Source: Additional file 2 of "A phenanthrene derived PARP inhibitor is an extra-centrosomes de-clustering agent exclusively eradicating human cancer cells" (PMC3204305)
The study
The authors treat human cancer cell lines, many of whose cells carry more than the usual two centrosomes, and normal proliferating human cells with PJ-34, a phenanthridine that inhibits PARP enzymes. They examine what it does to centrosomes, spindles, the cell cycle and cell survival, using fixed and live confocal imaging, flow cytometry and viability assays.

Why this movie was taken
It is the live view of a cell in interphase; a companion movie covers mitosis. One randomly selected MDA-231 human mammary cancer cell is shown in a single panel. It was transfected with γ-tubulin-GFP (green, centrosomes) and α-tubulin-RFP (red, microtubule arrays of the cytoskeleton); overlap of the two colours looks yellow. PJ-34 (20 µM) was added 24 hours after transfection, and the cell was incubated with it for 18 hours before imaging and kept in it during imaging. Confocal scanning ran overnight, about 15 hours; the frame interval is not stated and no clock is printed. Scale bar 25 µm. No untreated cell is shown.

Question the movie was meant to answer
How do the γ-tubulin-labelled centrosomes look and behave over time in an interphase cancer cell kept in PJ-34?

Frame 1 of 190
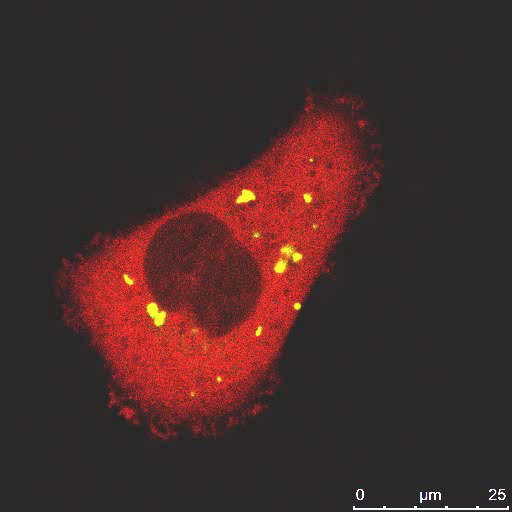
This MDA-231 cell is in interphase, with an intact, indented nucleus that still excludes most of the α-tubulin-RFP. An interphase cell normally has one or two centrosomes near the nucleus. Each is a pair of centrioles in pericentriolar material, where γ-tubulin ring complexes nucleate microtubules that organise transport and cell shape. Many cancer cells carry extra centrosomes and survive mitosis by clustering them into two spindle poles. The experiment asks how such centrosomes behave under PJ-34, which inhibits PARP enzymes, some of which are reported at centrosomes in other work.

The cell has already spent 18 hours in the drug, so this is not an untreated baseline. It holds about a dozen γ-tubulin-GFP foci, scattered instead of gathered at one centre. Some lie in groups against or near the nucleus, others far out in the cytoplasm. They range from specks under 1 µm to irregular bodies about 3 µm across, larger than a typical interphase centrosome. The large ones may be clustered centrosomes, and the small ones fragments of pericentriolar material, but overexpressed γ-tubulin can also aggregate, and no centriole marker separates these possibilities. The α-tubulin looks diffuse, without resolvable asters, so nucleating activity cannot be judged. The ruffled margins suggest a living, spread cell.

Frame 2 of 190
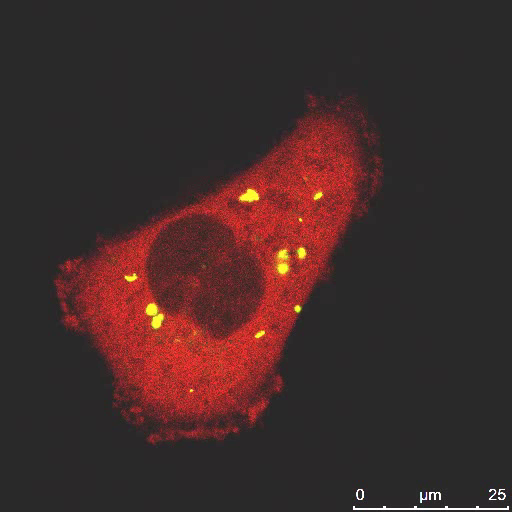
The γ-tubulin bodies remain dispersed, and the cell jostles them individually instead of moving them as one unit. If the 190 frames span the 15 hours evenly, this step is about 5 minutes. The larger bodies persist, including the pair against the nuclear indentation. In the trio on the opposite side of the nucleus, one member now sits slightly apart, while a body toward the narrow end of the cell moves nearly 2 µm outward and two elongated ones turn. Motor pulling along microtubules, actin-driven cytoplasmic flow or passive drift could each do this, and one step cannot distinguish them. It shows neither lasting declustering nor fragmentation.

Several small specks are missing or displaced; they may simply have left the confocal plane, so this is not evidence of disassembly. The cell remodels its ruffled edges while its nucleus stays intact, consistent with a living interphase cell.

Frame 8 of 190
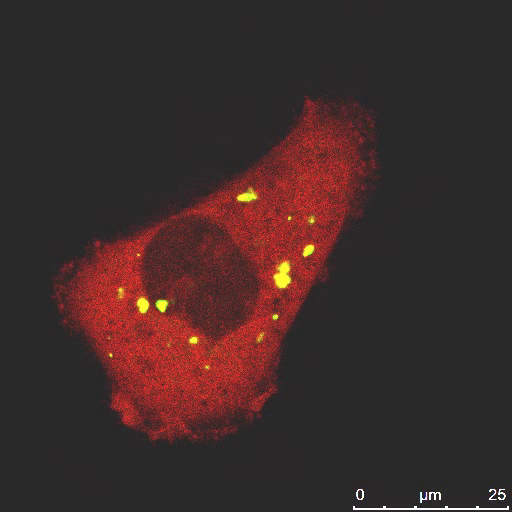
The cell lets its γ-tubulin bodies move as independent units, and one cluster has come apart. The two bodies touching at the nuclear indentation separate to about 4.3 µm (centre to centre) by frame 3, then draw back and settle about 3 µm apart. One slips into the indentation by frame 5, where it overlaps less α-tubulin-RFP and probably sits in a nuclear fold or just above or below the nucleus. In the trio across the nucleus, two bodies remain together while the third stays apart, so separation is selective. It may reflect lost linkage or merely loosely associated bodies, and with no untreated cell it cannot be assigned to PJ-34.

The body near the narrow end reverses its earlier outward step and wanders about 4 µm inward, and another moves inward from the cell margin. Such back-and-forth motion fits opposing motors or cytoplasmic flow, not steady gathering. The focus below the nucleus sharpens from a faint blur, so it probably entered the focal plane instead of forming anew. The nucleus stays intact.

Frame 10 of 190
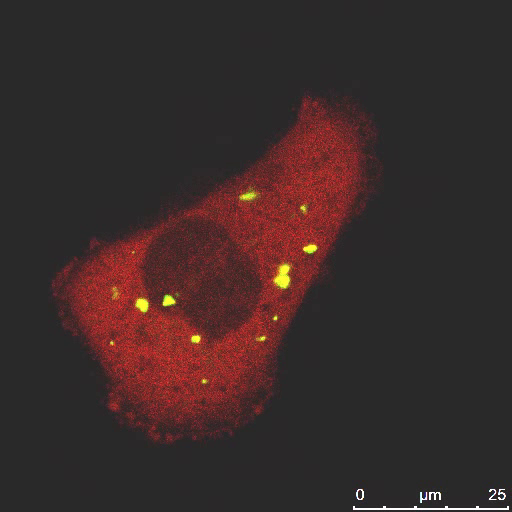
The cell keeps the γ-tubulin bodies loosely positioned but does not pull them all apart. At the nuclear indentation, the two bodies first draw together to about 2.5 µm, then part to about 4.4 µm as the inner one moves farther over the indentation while the outer one hardly moves. This reversal argues against steady repulsion and suggests that changing local forces act mainly on one body, possibly motors or the nuclear surface. Across the nucleus, the joined pair becomes more compact and then shows its waist again without separating, so its partners either adhere or are linked; the nearby third body turns in place.

Small foci travel farther. One below the nucleus moves about 2 µm toward the broad margin over two successive steps, which fits transport or flow. A speck toward the narrow end disappears as its neighbour moves inward; merging or leaving the focal plane are both possible. The cell's marginal ruffles flatten and the nucleus stays intact.

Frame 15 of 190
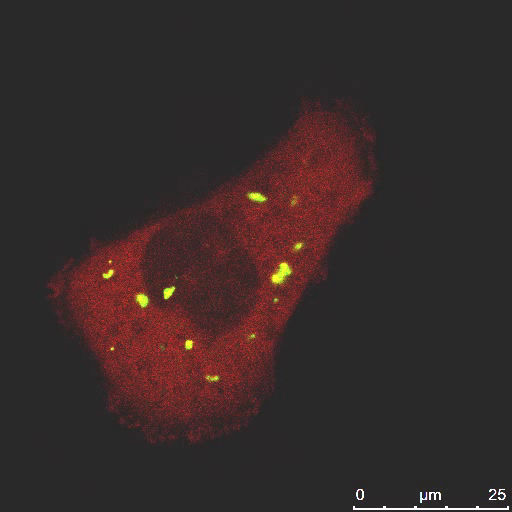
The cell keeps its γ-tubulin bodies in two states: some stay joined and turn as a unit, while others wander singly. The focus toward the broad margin now shows two lobes about 1 µm apart, which tumble together through several orientations. That fits a physical link, as between paired centrioles, or a simple aggregate. It need not have just divided, since an end-on doublet would look like one speck. Across the nucleus, the joined pair turns without parting. A small speck runs about 3 µm toward it, then stalls without joining, as brief motor-driven transport or flow would produce.

At the nuclear indentation, spacing swings between about 3.6 and 5.5 µm and returns near its start, so it shows no lasting separation. The inner body stretches toward a faint companion speck, perhaps pulled from one side. The focus below the nucleus fades and returns, strengthening the case for focal-plane excursions over disassembly. The nucleus remains intact, with no sign of mitotic entry.

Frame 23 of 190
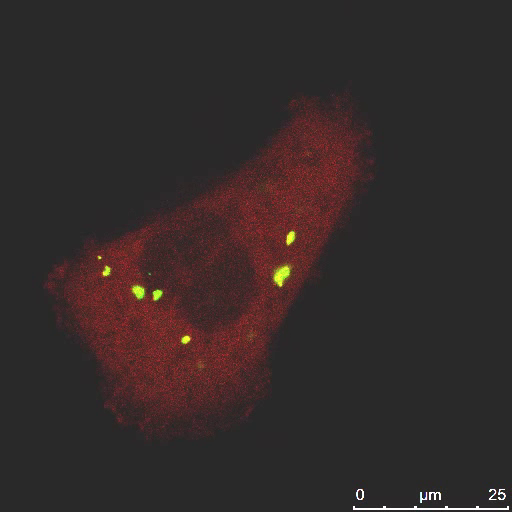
The cell keeps its larger perinuclear γ-tubulin bodies while several outlying ones fade from the imaged plane, roughly over 40 minutes if frames are evenly spaced. The elongated body toward the narrow end dims and blurs progressively to a trace, and the doublet near the broad margin becomes one weak smudge. The focus by the opposite margin fades similarly but then returns, so focal excursions probably explain much of the loss; disassembly of the others cannot be excluded. α-Tubulin-RFP also dims across the cell, which may be bleaching or focal drift and does not show microtubule loss.

At the nuclear indentation, the inner body withdraws and ends about 3 µm from its partner, down from 4.5 µm, again without joining. Across the nucleus, the joined pair turns between two-lobed and compact views, while the third body approaches to under 4 µm and then retreats to about 6 µm. Proximity alone therefore does not make these bodies cluster, and their tethering looks local. The nucleus stays intact.

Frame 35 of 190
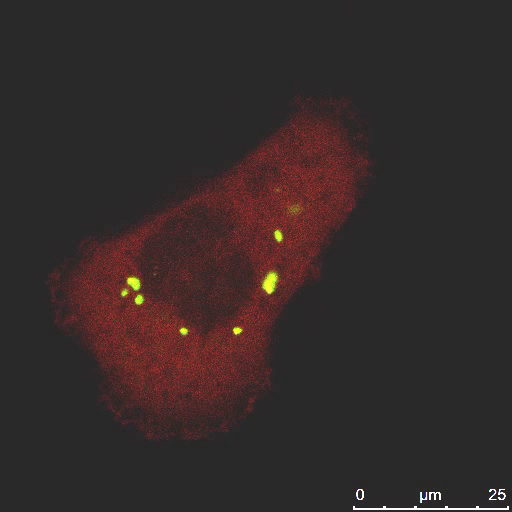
The cell brings one outlying γ-tubulin body up to its perinuclear pair, largely in a single fast move. Beside the nuclear indentation, this body first drifts about 3 µm, then jumps about 4.5 µm between frames 30 and 31 (at least 0.9 µm per minute if frames are evenly spaced) and settles 2 to 3 µm from the pair, making a loose trio. Within the pair, the inner body has moved out of the indentation, but spacing stays near 3 µm, so grouping is not fusion. The focus by the opposite margin moves about 4 µm along the underside of the nucleus, and the joined pair turns without parting and shifts about 2 µm nuclearward. Because the nucleus barely moves, dynein probably contributes, as it does in holding interphase centrosome clusters together in mouse neuroblastoma cells (PMC4260758), although cytoplasmic flow could do the same.

Not everything moves inward. Toward the narrow end, a body returns sharply at frame 26 about 3 µm from where the elongated one faded, lies nearly 7 µm from that place by frame 28, then blurs again by frame 35. It is probably the same body travelling through the focal plane, but a fainter neighbour leaves its identity open. Near the broad margin, a focus, probably the lost doublet, turns sharp at frame 30 and is lost again. The nucleus remains intact, so this is interphase repositioning and not spindle-pole clustering.

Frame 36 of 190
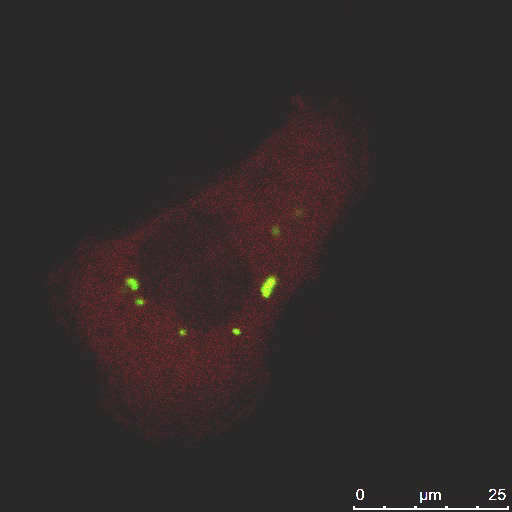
The cell holds its γ-tubulin bodies almost in place over this step, so the gathering beside the nucleus neither tightens nor disperses. At the nuclear indentation, the established pair remains about 3 µm apart, and the newcomer that made it a trio fades to a faint trace where it stopped. The two foci along the underside of the nucleus hardly move, and the joined pair across the nucleus shifts less than 1 µm without parting, consistent with its local link.

The α-tubulin-RFP dims by about 40% in cytoplasm and nucleus alike, the marginal ruffles fade, and the smaller γ-tubulin bodies weaken most, including the one between the joined pair and the narrow end. So abrupt and proportionate a loss, with the cell outline and nuclear position preserved, fits a focal shift or weaker illumination better than bleaching, and does not show microtubule depolymerisation or loss of γ-tubulin. The nucleus remains intact, so the cell is still in interphase.

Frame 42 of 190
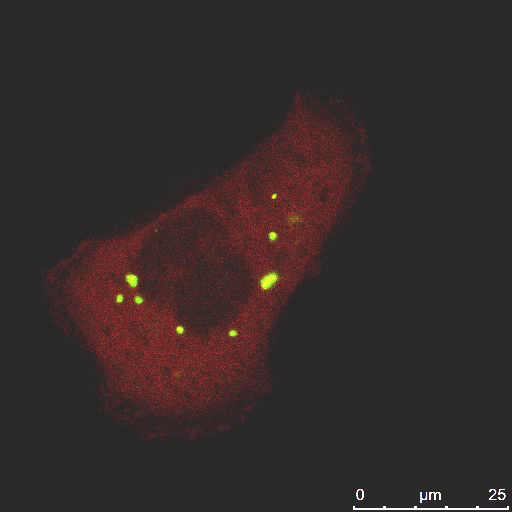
The cell keeps its γ-tubulin bodies gathered loosely around the nucleus without joining them. At the nuclear indentation the newcomer flickers, then strengthens from frame 40 and is sharp by frame 42, so it had left the focal plane and was not absorbed by its neighbours. The trio ends as a triangle with about 3 to 3.6 µm between members: grouping persists, but something limits closer approach or no link forms. Across the nucleus the joined pair turns obliquely, still attached. Of the two foci along the underside of the nucleus, the one nearer this pair dips about 1.5 µm away while fading, then comes back, as if held near the nucleus by a local restraint.

α-Tubulin-RFP and the marginal ruffles recover across the cell, mostly over the last two frames, while γ-tubulin foci sharpen and a speck reappears toward the narrow end. This joint recovery argues against bleaching or microtubule loss as the cause of the earlier dimming, and fits a passing change in focus or illumination. The intact nucleus still indicates interphase.

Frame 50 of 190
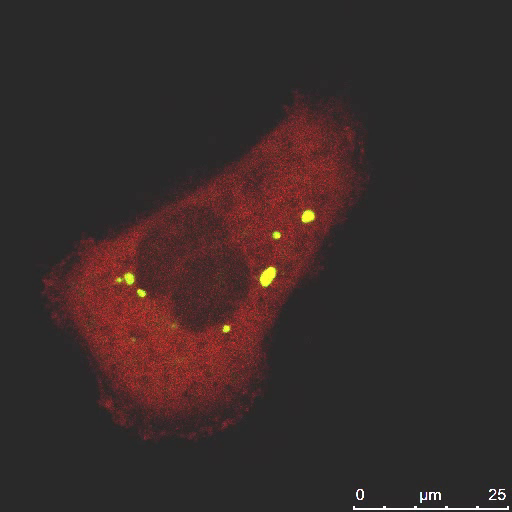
The cell keeps its γ-tubulin bodies mobile along the nuclear surface while their grouping shifts. Beneath the nucleus, the focus nearer the joined pair climbs about 3 µm along the nuclear edge toward it by frame 46, then slides most of the way back by frame 49. Following the edge both ways suggests confinement near the envelope, perhaps with motors pulling alternately, though flow could contribute. Its partner drops to a trace after frame 47, probably leaving focus.

At the nuclear indentation, the trio's newcomer first nears the lower member, fades, and then a small body, probably the same one, touches the upper member at frame 47 before parting to nearly 2 µm. Contact alone is therefore not a lasting link. The joined pair turns and looks compact without a waist; brighter signal may hide its lobes, so fusion is not shown.

Toward the narrow end, a blurred body sharpens at frame 43 and stays bright, again fitting a focal return. The nucleus remains intact.

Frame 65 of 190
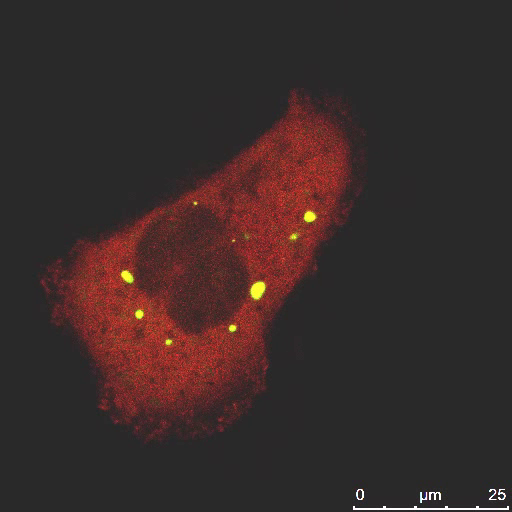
The cell re-sorts its γ-tubulin bodies beside the nucleus, joining two while releasing a third. At the nuclear indentation, the small newcomer reaches the upper member by frame 57. From frame 60 they form one elongated body that turns as a unit, so this contact has outlasted the brief touch at frame 47, probably through a link or adhesion; fusion is not resolved. The lower member comes within about 2 µm at frame 60 but is over 6 µm away by frame 63, undoing the trio. It and the returning focus beneath the nucleus both shift toward the broad margin, which suggests shared flow or outward pulling.

Across the nucleus, the joined pair swings and settles nearly 3 µm along, against the nuclear edge. Toward the narrow end, two bodies approach to about 3 µm and part without joining. Tiny specks appear by the nucleus from frame 60; shedding or entry into focus could explain them. The nucleus remains intact.

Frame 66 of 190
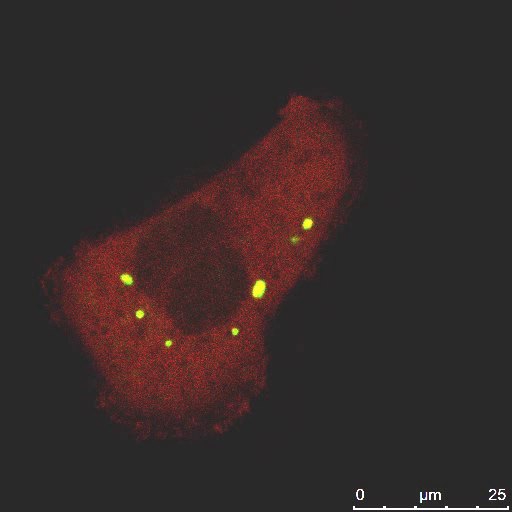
The cell keeps its larger γ-tubulin bodies in the same loose perinuclear arrangement, with only small local shifts. At the nuclear indentation, the two recently joined bodies stay together as one elongated body that tilts slightly, adding one more step to their lasting contact. The lower member remains about 6 µm away, so the released body is not being recaptured. Across the nucleus, the joined pair also turns a little at the nuclear edge without parting. Toward the narrow end, the brighter body moves about 1 µm toward its fainter neighbour, narrowing the gap from about 4 to 3.3 µm, within the range of their earlier approaches and partings.

The tiny specks around the nucleus vanish as α-tubulin-RFP dims throughout the cell. As at frame 36, a passing change in focus or illumination probably explains both; this loss neither shows disassembly nor settles whether the specks were shed. The nucleus remains intact, so the cell is still in interphase.

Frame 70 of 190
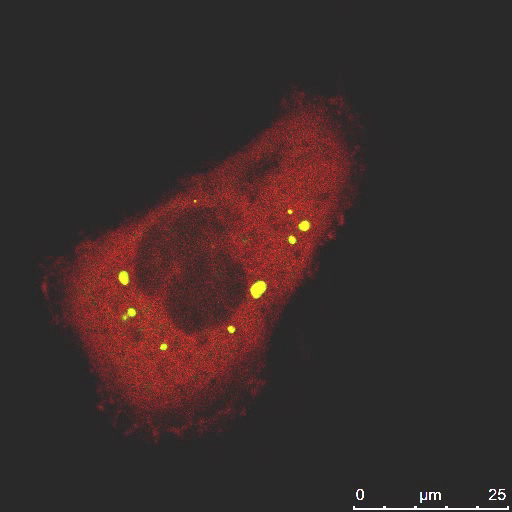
The cell holds its larger γ-tubulin bodies near the nucleus while each turns separately, so their restraint allows rotation but little travel. At the nuclear indentation, the body made from two joined members tumbles through several orientations without parting, which again favours a link or adhesion. The lower member stays about 6 µm away, so it is not recaptured. Across the nucleus, the joined pair tilts and swings partly back at the nuclear edge. Only one focus beneath the nucleus makes a distinct excursion, about 1.6 µm toward the broad margin in one step, and then largely stalls.

As α-tubulin-RFP and the nuclear lobes become clearer over the last two frames, faint foci appear: one beside the lower member (about 1.4 µm away), one near the bodies toward the narrow end and one at the nuclear edge. This joint return supports focal recovery over new assembly or shedding. The nucleus remains intact.

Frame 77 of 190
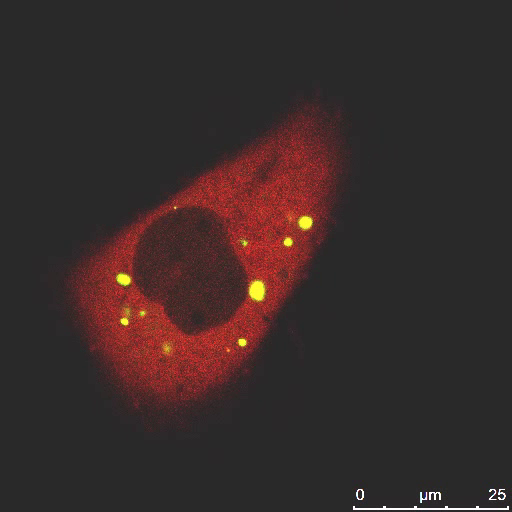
The cell keeps its γ-tubulin bodies dispersed, and much of their apparent brightening and fading reflects the depths at which they sit. The basal-looking ruffles disappear while the nucleus becomes darker and sharply bounded, so the plane has probably moved higher in the cell; the smoother nuclear outline need not mean reshaping. The lower member and one focus beneath the nucleus blur progressively, while the lower member's companion stays sharp and small foci emerge near the indentation and on the nuclear side facing the narrow end. This fits a three-dimensional scatter, without showing breakup or new assembly.

True lateral movement continues. The other focus beneath the nucleus travels nearly 3 µm outward, mostly by frame 72, then slows, so its earlier confinement along the envelope was loose; motors or flow could carry it. The two bodies toward the narrow end part from about 3 to 4 µm. Both joined bodies turn without separating, still favouring linkage or adhesion. The nucleus remains intact.

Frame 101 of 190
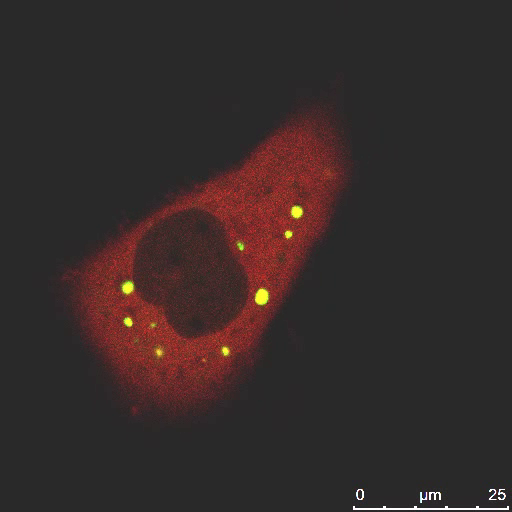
The cell keeps its large γ-tubulin bodies beside the nucleus for roughly two hours (if frames are evenly spaced) while smaller ones travel, so restraint differs between bodies. One focus beneath the nucleus drifts steadily about 3 µm along the underside, away from the joined pair. Toward the narrow end, an outlying body that sharpened by frame 81 moves nearly 6 µm outward and fades. The two bodies there shift together about 2 µm the same way after frame 97, suggesting shared flow or transport, or a link between them.

At the indentation, the blurred lower member lies against its companion from frame 81 to 84, and from frame 85 only one, slightly larger body is seen and no second emerges; joining or overlap in depth are both possible. The remaining body comes within about 4.4 µm of the two joined bodies by frame 89, then retreats to 5.6 µm. These joined bodies become rounder (length-to-width ratio from about 1.3 to 1.2 and below) while the focal plane holds steady, and the joined pair stays near 1.2; neither proves fusion.

A small focus stays at the nuclear edge facing the narrow end and now shows two lobes, perhaps a centriole pair or a small aggregate. The nucleus remains intact.

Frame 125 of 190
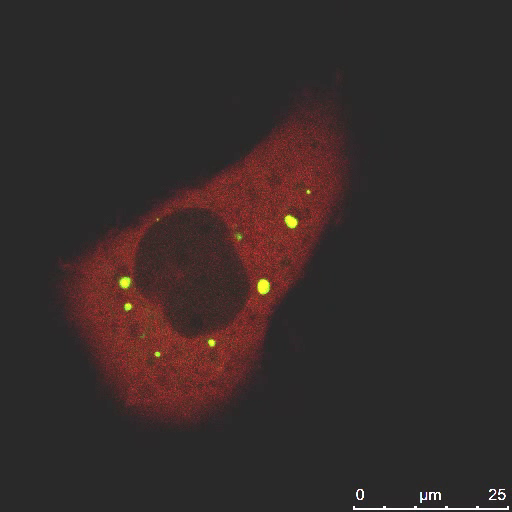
The cell brings two more γ-tubulin bodies together: toward the narrow end, the pair that had approached and parted before now closes steadily from about 4 µm to 2.2 µm by frame 105, touches by frame 107, and by frames 111 to 113 forms one lobed body. It then tilts as a unit through frame 125, about an hour if frames are evenly spaced, so a link or adhesion probably holds it, although fusion is unproven. The larger partner was already round before contact; the joined body is about 1.6 times as long as wide at first and about 1.3 times by frame 125, so its parts draw closer together. Directed motors or flow could have closed the gap.

At the indentation, the remaining body moves from 5.6 to about 4 µm from the two joined bodies by frame 109, then stalls, so approach does not guarantee capture. One focus beneath the nucleus returns to the nuclear edge by frame 113. The joined pair and the small focus facing the narrow end each slide 1.5 to 2 µm along the edge, while an outlying body moves about 5 µm inward after frame 117. Joining thus proceeds locally, without one common centre, and the nucleus remains intact.

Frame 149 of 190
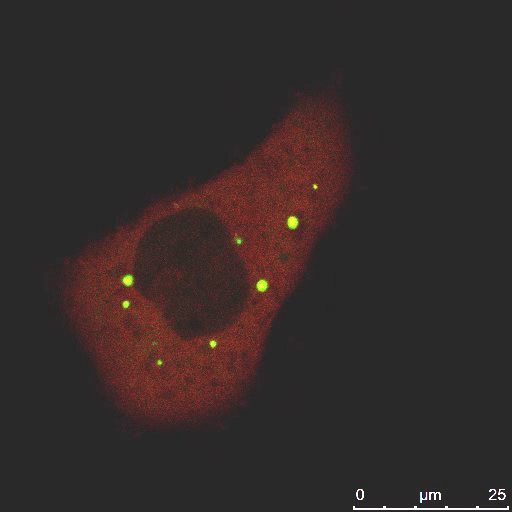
The cell has settled into a stable arrangement of separate γ-tubulin bodies, with no new joining or splitting over about two hours if frames are evenly spaced. The body that formed toward the narrow end stays single and slowly loses its lobes. It looks round at frame 129 but elongated again at frame 137, so the round view was probably end-on as the body tumbled; its swings in shape then become smaller. This fits gradual tighter packing or coalescence, though bright signal could still hide two members. At the indentation, the remaining body holds 3.4 to 4 µm from the two joined ones, so its stall has become lasting. The joined pair across the nucleus swings about 1.4 µm and returns. It looks smaller and rounder by frame 149, which rotation or depth could explain.

Small foci still travel. The outlying one moves nearly 5 µm outward by frame 133, lingers near the margin, then returns about 2 µm in the last interval. The lower focus beneath the nucleus jumps about 2 µm outward between frames 137 and 141, continues to about 3 µm by frame 147, then largely returns. Larger bodies therefore seem more firmly anchored, or simply meet more drag. The nucleus remains intact, so nearly 12 hours of imaging have passed without mitotic entry; without an untreated cell, this does not show arrest.

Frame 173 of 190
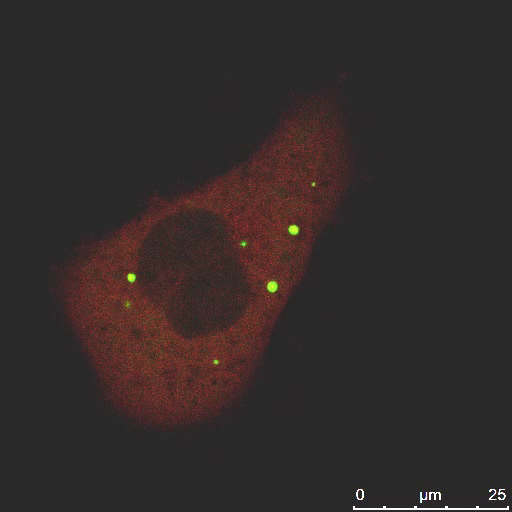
The cell still holds its three large γ-tubulin bodies apart, and all now appear round and compact frame after frame (length-to-width ratio about 1.05 to 1.1). That persistence makes end-on viewing a weaker explanation and favours tight packing or coalescence, as expected of a protein aggregate or merged pericentriolar material; without a centriole marker this remains a guess. The joined pair across the nucleus slides about 1.7 µm outward, mostly after frame 157, and stays off the nuclear edge, so its hold there was not permanent.

Beneath the nucleus, the gap between two foci first widens from about 9 to 11 µm by frame 163. One then runs nearly 4 µm toward the other in two frames, the other turns toward it, and by frame 169 they are about 6 µm apart. Only one remains at frame 173. It is no brighter, so focal loss seems likelier than merging. The outlying focus jitters by 1 to 3 µm with little net travel.

At the indentation, the remaining body blurs from frame 161 while a faint focus flickers in beside the nuclear cleft and the nuclear edge softens, which together suggest a slow focal drift. α-Tubulin-RFP fades only gradually, as bleaching would. The nucleus remains intact.

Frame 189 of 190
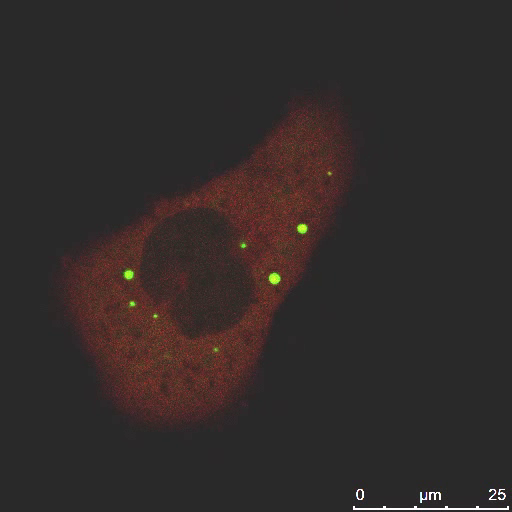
The cell ends the recording in interphase, its γ-tubulin bodies still scattered in compact units, not gathered at one centre. Beneath the nucleus, the lost focus reappears faintly by frame 176 and distinctly at frame 178, about 7 µm from its neighbour. It then comes and goes, which supports focal loss over merging. The neighbour moves about 2 µm nuclearward.

At the indentation, the remaining body sharpens about 4.5 µm from the round body formed by joining, still uncaptured. The small focus glimpsed there earlier flickers on and off and is crisp at frame 189 beside the deepening nuclear cleft. A changing focal depth could explain both, so new assembly or nuclear reshaping is not shown. Toward the narrow end, the outlying focus moves about 3 µm outward.

The three large bodies stay round after local joining, probably as coalesced material or aggregates; centriole content and any PJ-34 effect remain unresolved. With the nucleus intact throughout about 15 hours, no mitosis was seen.

